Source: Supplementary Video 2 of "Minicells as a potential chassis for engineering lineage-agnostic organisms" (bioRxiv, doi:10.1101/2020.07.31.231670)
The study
The authors work with an E. coli strain whose aberrant divisions near the cell poles produce small, roughly spherical minicells that lack chromosomal DNA. They purify minicells and measure how much protein they can make, as a possible starting point for building synthetic cells.

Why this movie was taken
It follows a minicell-producing strain (DS410 in the paper's related figures) carrying a medium-copy plasmid (10-20 copies per cell) that constitutively expresses the green fluorescent protein sfGFP. Green is sfGFP fluorescence; there is no brightfield channel or second marker. Single panel, inverted light microscope, cells on a 1.5% agarose pad with LB medium at 37°C. One image every 40 min; the printed clock (hours:minutes) runs from 00:00 to 21:20, although the methods mention 18-hour recordings. The methods say all frames of a video have the same display levels. No drug treatment is mentioned for this movie. No scale is given.

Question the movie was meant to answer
How is plasmid-encoded sfGFP distributed between progenitor cells and the minicells they form, and how does the fluorescence of each behave over time?

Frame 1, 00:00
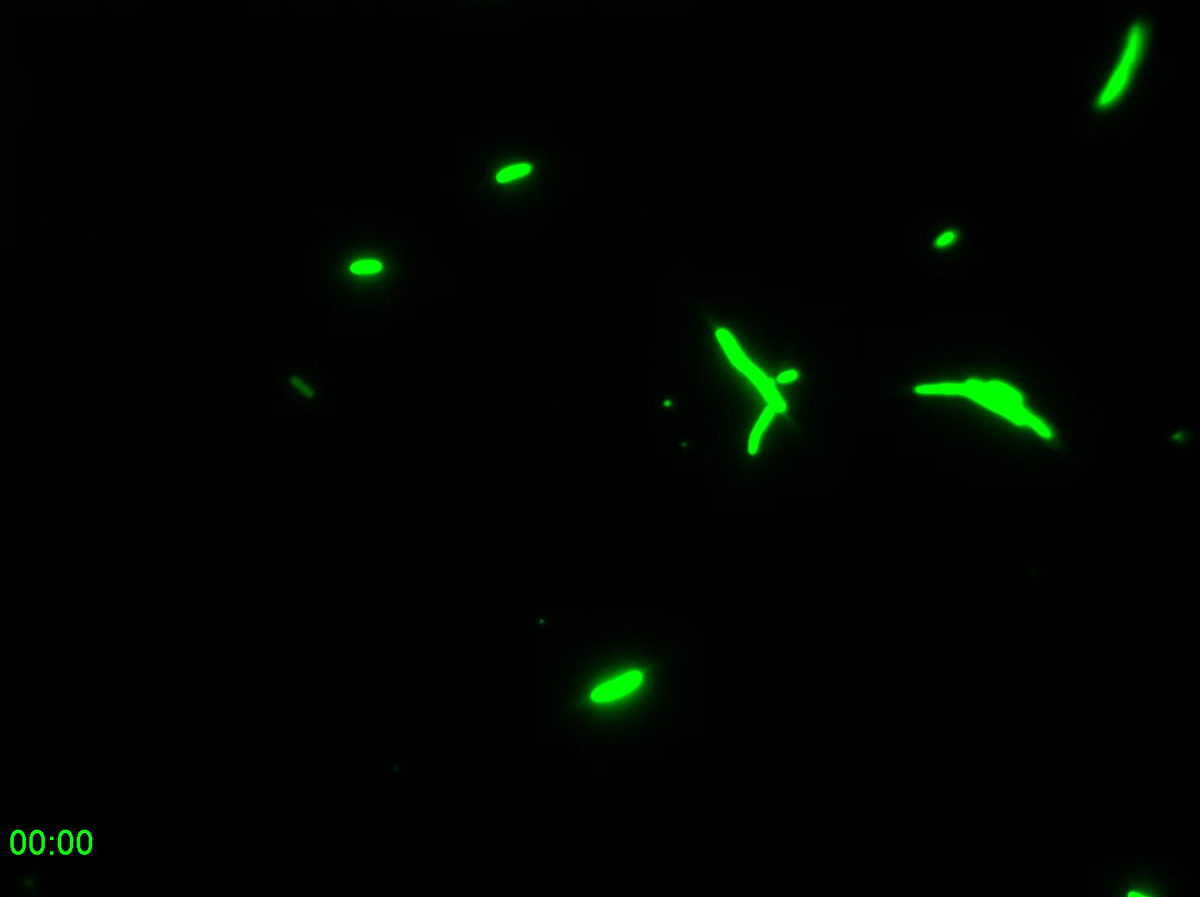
E. coli normally places its division ring at midcell because the Min proteins, with MinD and MinE oscillating from pole to pole, keep the inhibitor MinC concentrated near the ends, where it blocks FtsZ assembly. DS410 is known to lack working Min, so FtsZ can also constrict next to a pole. That pinches off a minicell with ribosomes, enzymes and sometimes plasmid but no chromosome, and because polar divisions replace some midcell ones, progenitors often become long. Progenitors can make sfGFP and also dilute it by growing; a minicell starts with inherited sfGFP and can add more only if its transcription and translation machinery, plasmid or surviving mRNA, and energy last. The movie tests how these balances play out.

At the start, a few isolated progenitors sit on the pad with room to grow. They range from short rods to long, filament-like cells, as expected when division sites are misplaced, though some long shapes may be cells touching end to end. Most hold enough sfGFP to saturate the display, so differences among them are hidden. One rod is much dimmer, perhaps from plasmid loss, low copy number or poor health. A few tiny, weakly fluorescent spots near the filaments and elsewhere are probably minicells already released, although debris is possible without brightfield.

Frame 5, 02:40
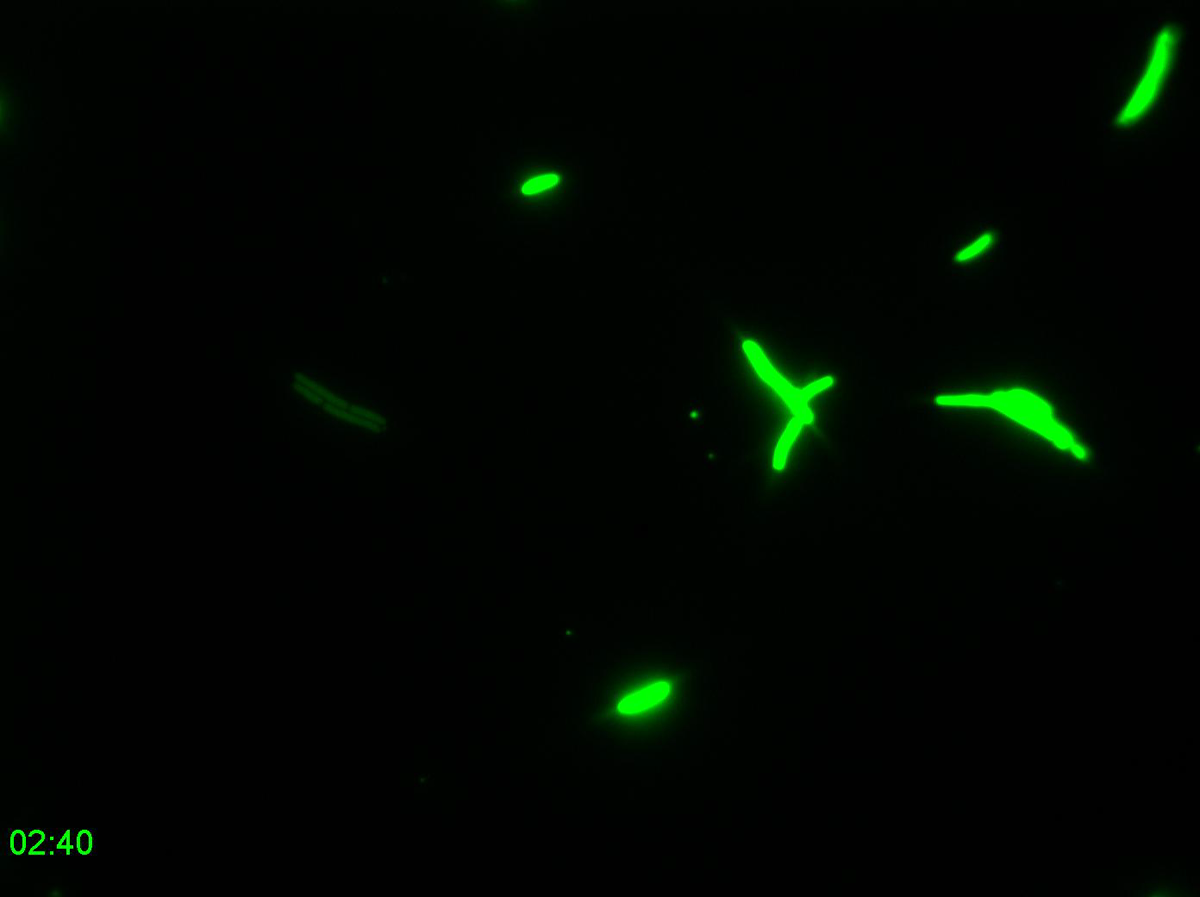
The dimmest rod turns out to be the most vigorous, so poor health no longer explains its weak signal. It grows and divides into two side-by-side files of at least four rods. Its area rises about fivefold while sfGFP brightness falls only about 40%, although dilution alone would leave a fifth. The lineage therefore still makes sfGFP, only more slowly than growth dilutes it. Weak expression or low copy number would explain this better than plasmid loss, and the lineage may also be spared the cost of making so much sfGFP.

Among the bright progenitors, the short rod beside the branched group and the isolated small rod both lengthen without visibly dividing. Both stay at the display limit, so any dilution is hidden. The larger bright cells change little, perhaps from expression burden or earlier damage. One bright rod vanished within the first 40 minutes, leaving faint specks along the place it lay, which fits lysis better than detachment.

The tiny spots neither grow nor clearly fade, as expected of chromosome-free minicells retaining stable sfGFP, though debris remains possible. No new minicell release is clear.

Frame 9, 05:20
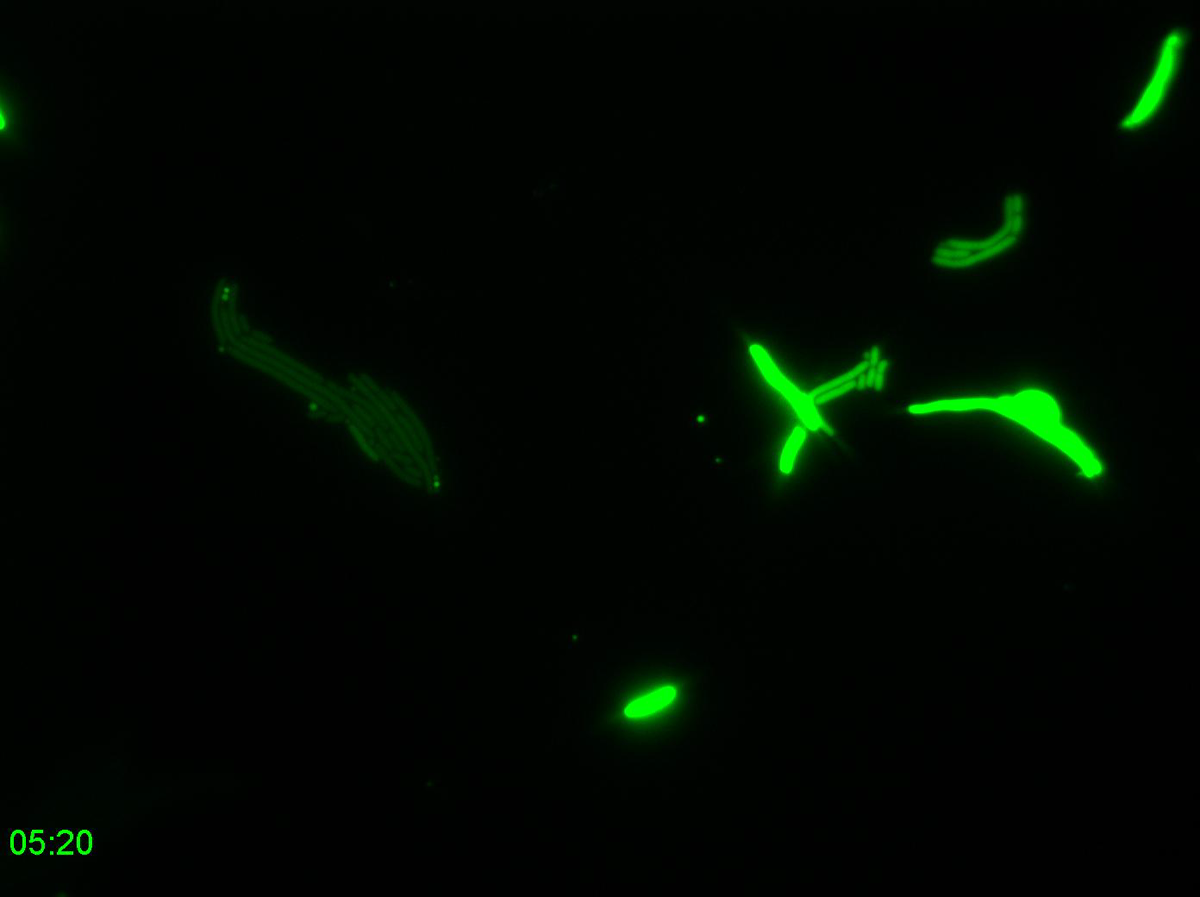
The dim lineage now makes sfGFP almost as fast as growth dilutes it, and it appears to be producing minicells. From 02:40 to 05:20 its area grows about sixfold, yet its rods dim by only about 15%. Dilution alone would leave a sixth, so this lineage has evidently kept the plasmid, perhaps at low copy number or activity. Small spots brighter than the rods appear where polar divisions would leave them, at the lower tip by 04:00, both tips by 04:40 and a margin by 05:20. Multicopy plasmids collect at nucleoid-free poles in normal E. coli [PMC3902917], so these minicells may have inherited extra copies, and whatever they make is not diluted by growth.

The two lengthening bright rods divide repeatedly, the isolated one by 03:20 and the one beside the branched group by 04:00, and their descendants dim below saturation: growth dilutes a high starting level.

Most large bright cells stay nearly static, but the swollen filament's bulge rounds, perhaps where its wall has weakened, and its thin arm extends. Another short bright rod vanishes between 03:20 and 04:00, again leaving faint specks in its place, which favours lysis over detachment.

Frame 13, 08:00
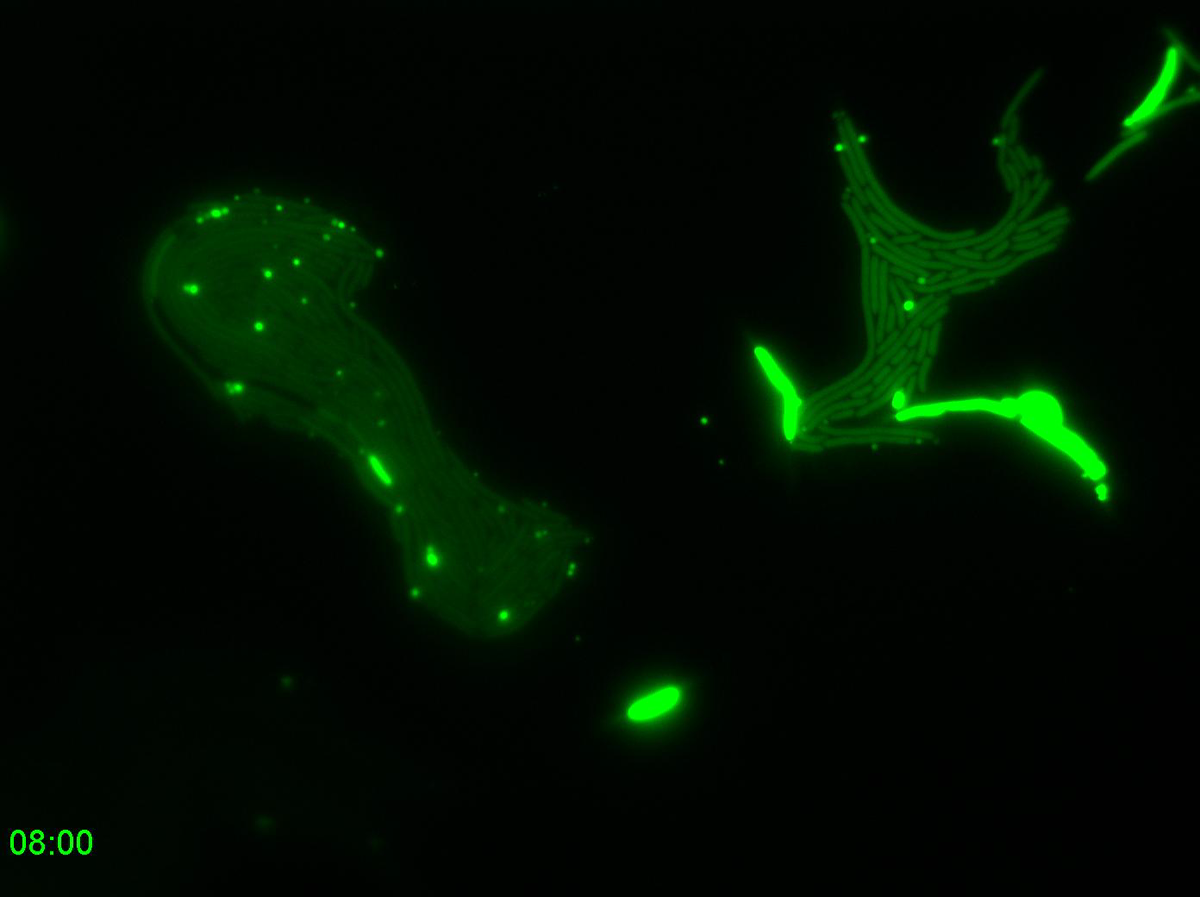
Minicells are now accumulating in all the growing lineages, and many shine far brighter than the rods around them. In the dim colony they spread from the margins into the interior. One at the margin roughly quadruples its total signal between 05:20 and 06:40. Inherited cytoplasm at parental concentration cannot explain this, so minicells probably keep making sfGFP from plasmids without diluting it. One rod there also brightens from 07:20 to 08:00, probably because it stopped growing: escape from dilution, rather than minicell identity, may be what matters.

The colony's rods brighten slightly, so synthesis now at least matches growth, although packed cells add stray light. The two brighter lineages meet by 07:20 while still dimming; a round minicell released near one by 06:00 stays bright.

A very faint colony advances from beside the dim one, well inside the field by 08:00, with a few brighter specks. It is either nearly free of sfGFP or shows only scattered light and autofluorescence, as plasmid loss would produce.

The swollen filament divides near its ends, a small saturated body separating by 06:40. The branched group's lower bright rod vanishes between 06:40 and 07:20, by lysis or detachment. The isolated large cell and the spots beside the branched group barely change, but one of the faintest original spots fades from view.

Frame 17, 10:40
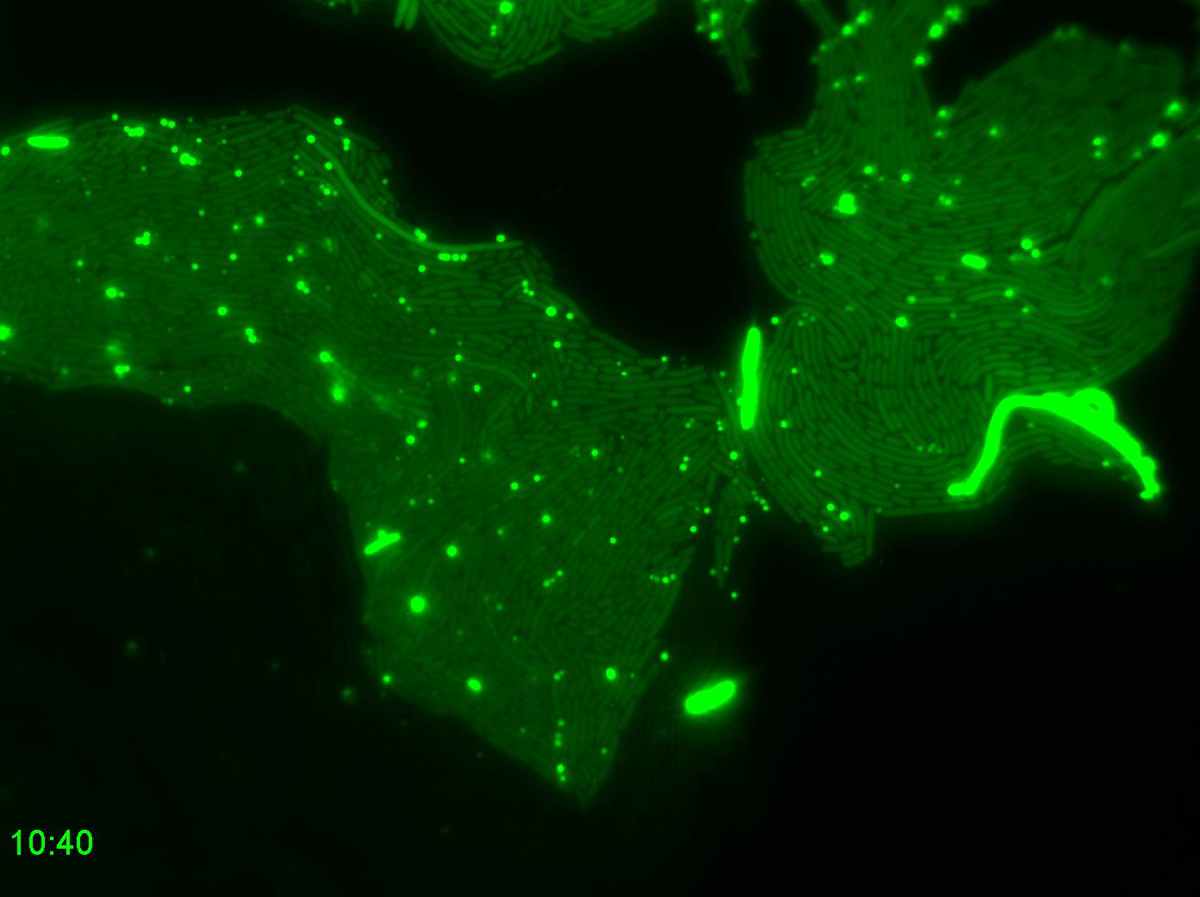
The growing lineages now make sfGFP at least as fast as growth dilutes it. The dim colony expands several-fold, yet its rods brighten to roughly three quarters of the level in the lineages descended from bright progenitors, which have themselves begun to brighten. Similar growth and expression states probably pull them toward a common level, though stray light or cell stacking may add signal.

The nearly dark colony turns out to be a dense sheet of aligned rods. It presses along the dim colony's flank by 09:20 and wraps around its lower end by 10:00, shaping a sharp concave border. By 10:40 it has shoved the isolated large cell about one cell length sideways; that cell stays saturated and does not grow. Plasmid-free cells are known to outgrow plasmid-bearing ones without selection [PMC3061898], but plasmid loss here is a guess. A third bright colony enters from above by 10:00.

Minicells multiply across the bright populations, often in short rows that could come from repeated polar divisions, and vary widely in brightness, perhaps with plasmid inheritance, age or energy. The bright rod at the dim colony's margin stays short, supporting growth arrest without dilution.

The dim and right-hand populations touch by 10:40. Growing rods straighten the bent pair of bright cells and fold the swollen filament's thin arm.

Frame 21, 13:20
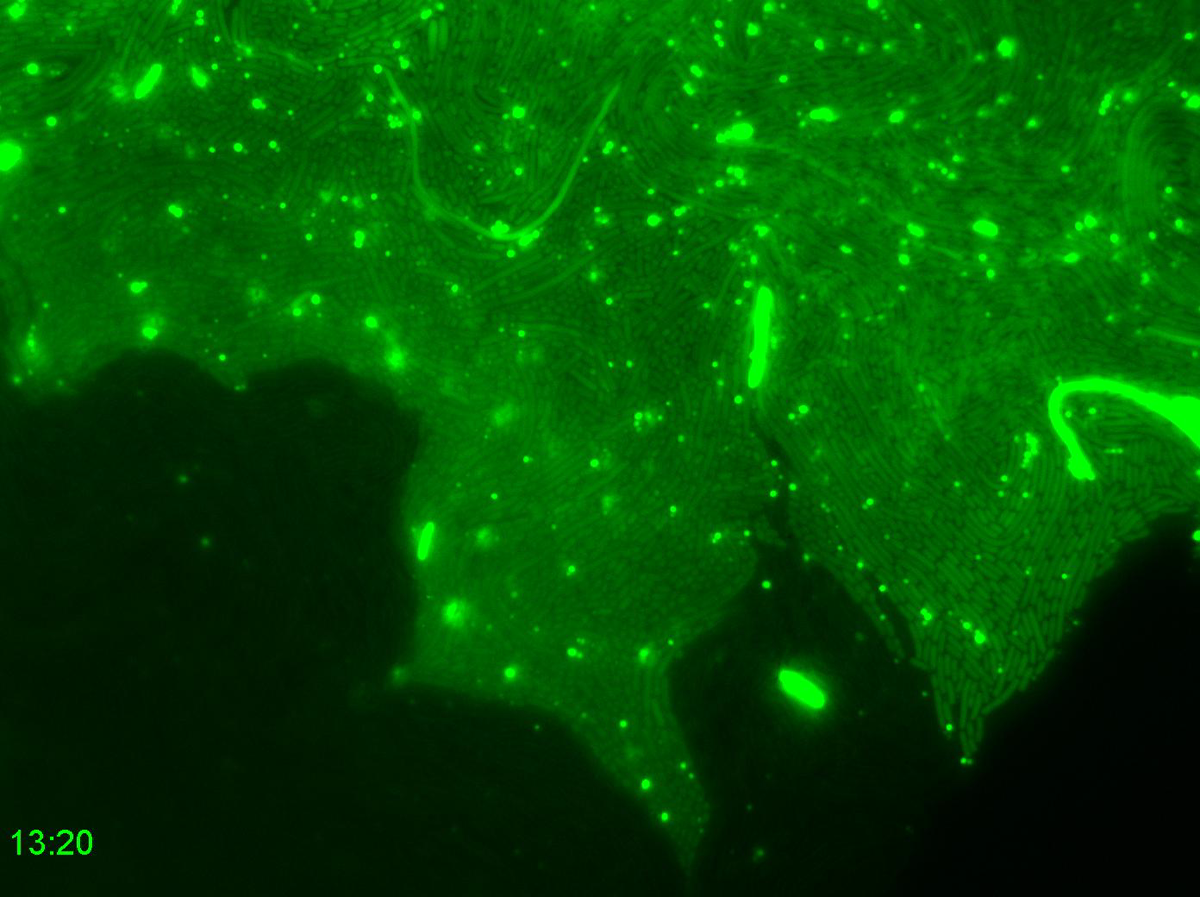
The bright populations are being hemmed in as well as crowded. Nearly dark cells reach both sides of the dim colony's lower tip, which is drawn into a thin spike and nearly stops after about 12:00, while those cells keep advancing across the pad. Confinement therefore explains this stall better than a general shortage of nutrients. The right-hand lineage's tip slows too, but its other flank still faces bare pad and keeps advancing.

Rods brighten in every bright population, so sfGFP is being diluted less as crowding slows growth. Blurring of individual rods suggests cells are stacking, so some of the added brightness is overlap and stray light.

The dim, right-hand and upper colonies close the gap between them by about 12:00. A long cell on the dim colony's edge bends into a U and lengthens without visibly dividing until about then, showing that filamentation continues.

Minicells keep accumulating. Beside the swollen filament, a faint row becomes a brighter cluster, consistent with continued sfGFP synthesis after release, though new minicells and crowding may contribute. The filament's thin arm folds further as neighbours push it. The isolated large cell, now surrounded by nearly dark rods, is carried and turned by 12:00 without lengthening, so its neighbours probably rotate it passively.

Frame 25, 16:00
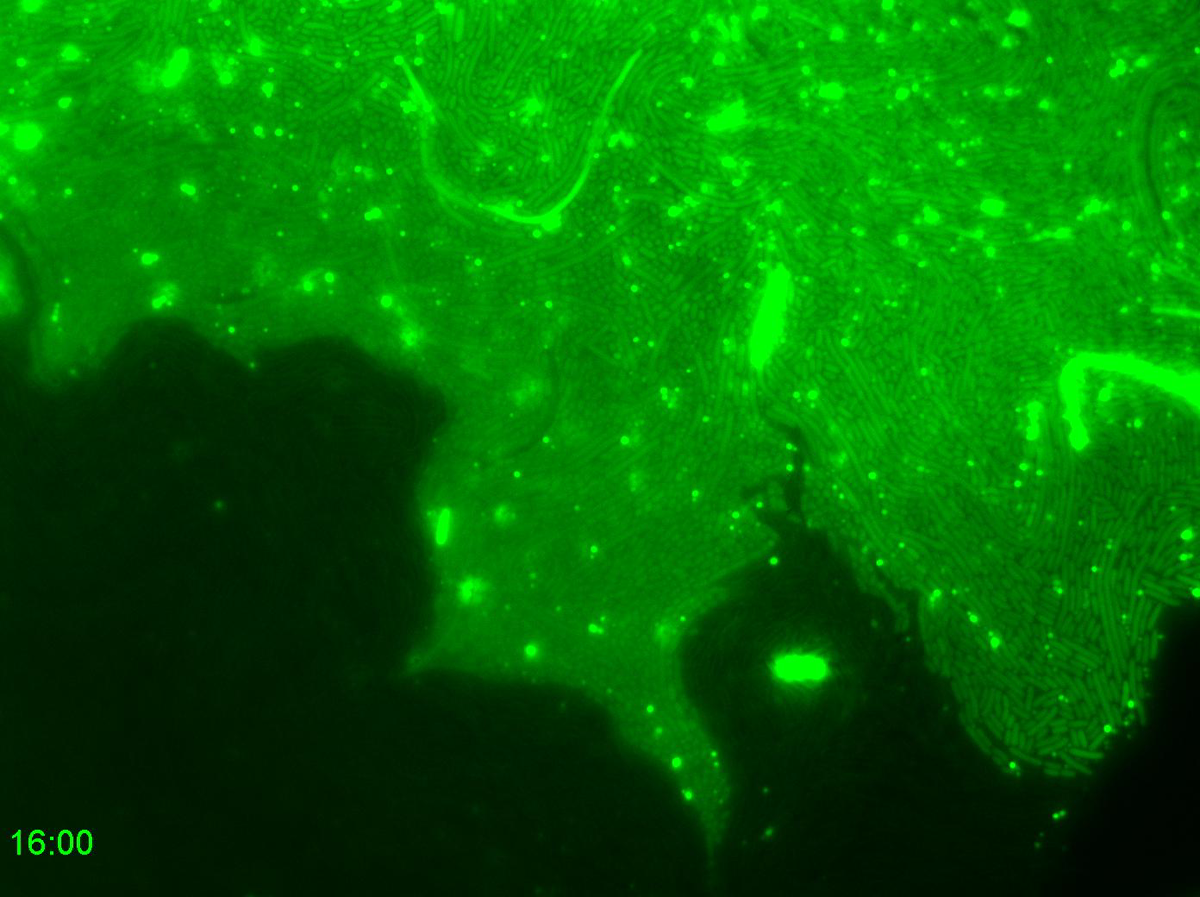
Growth has become local and depends on open space. Between 13:20 and 15:20 the right-hand lineage's narrow lower tip broadens about threefold into a lobe of short, jumbled rods, filling toward the bare pad. The tip's forward advance slows sharply after about 14:00, and by 14:40 nearly dark cells have spread beneath it; they probably block it while its open flank still grows. The dim colony, enclosed by nearly dark cells, only drifts with the field, and the U-shaped cell no longer clearly lengthens. Fresh LB at the open flank could also favour growth there.

sfGFP rises by about 35 to 60% in the upper and right-hand populations but only 20 to 30% in the dim colony, so their earlier convergence is coming undone. Rods in the lobe stay dimmer than those behind it. That fits continued synthesis with weaker dilution in slow-growing cells, although stacking also brightens the interior.

Minicells persist without obvious collective fading, but brightening rods narrow their contrast. Saturation hides whether the brightest still accumulate sfGFP. The isolated large cell keeps turning until about 14:40 without lengthening, as expected if the cells packed around it move it.

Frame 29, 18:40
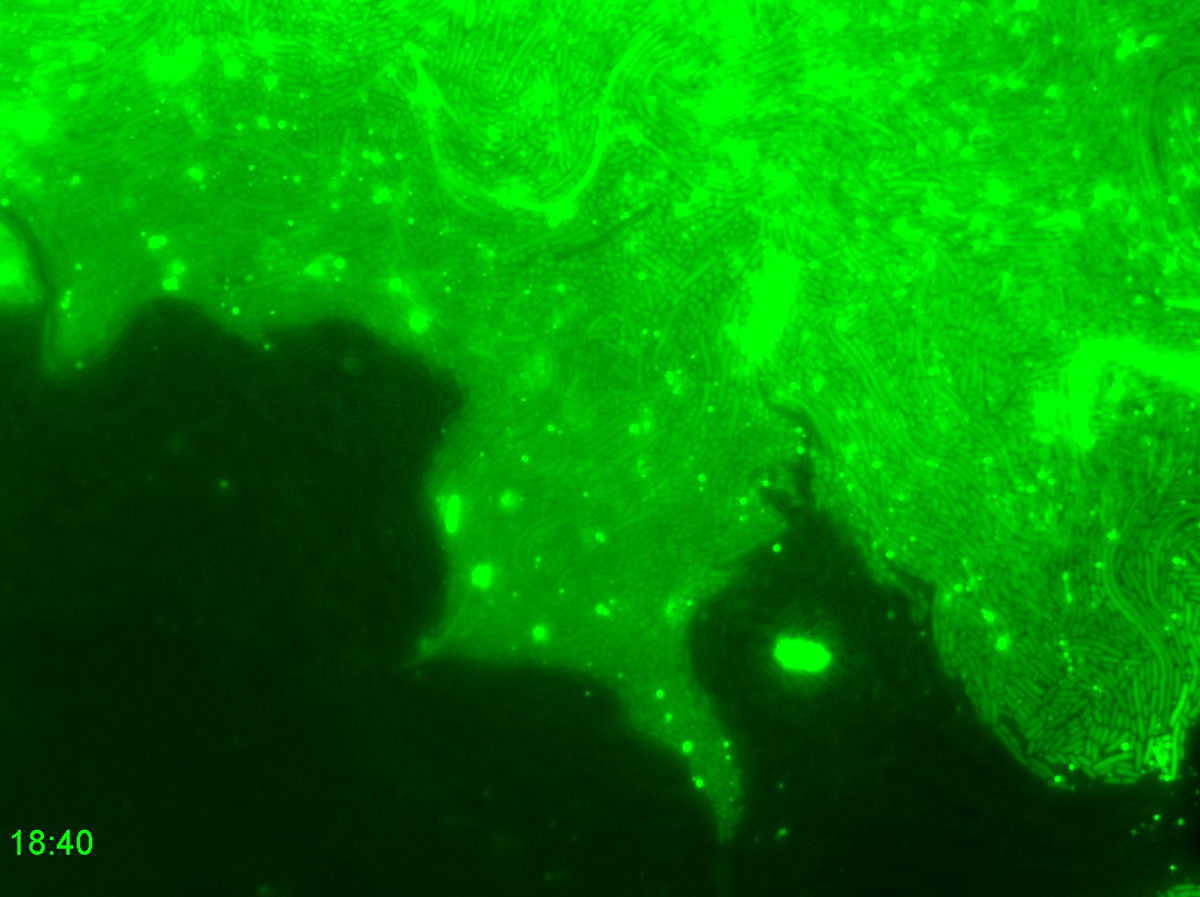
Growth is nearly over, but sfGFP keeps accumulating, so synthesis and net growth have uncoupled. The right-hand lobe's lower tip barely advances; until about 17:20 its right flank still fills outward and long files there bend into an S, probably buckling as cells elongate against crowded neighbours. Nearly dark cells pass beneath the lobe by 16:40, and its lower edge flattens against them, so confinement probably helps end its spread.

Rods brighten at a fairly steady pace throughout, by about 30% in the upper and right-hand populations and 20 to 24% in the dim colony, so the lineages keep diverging. Stable sfGFP with little dilution would do this, though stacked cells probably add signal and cell-layer thickness may differ.

A few rods at the lobe's lower right margin brighten well above their neighbours from 16:40. They may have stopped growing early, or edge oxygen may speed sfGFP chromophore maturation, which requires it.

Minicells cluster at that margin, and a beaded row inside the lobe grows more distinct, consistent with continued release or expression. Elsewhere they fade only relative to the rods, which now approach display saturation. Another bright colony appears at the field's edge from 18:00, beyond the nearly dark cells.

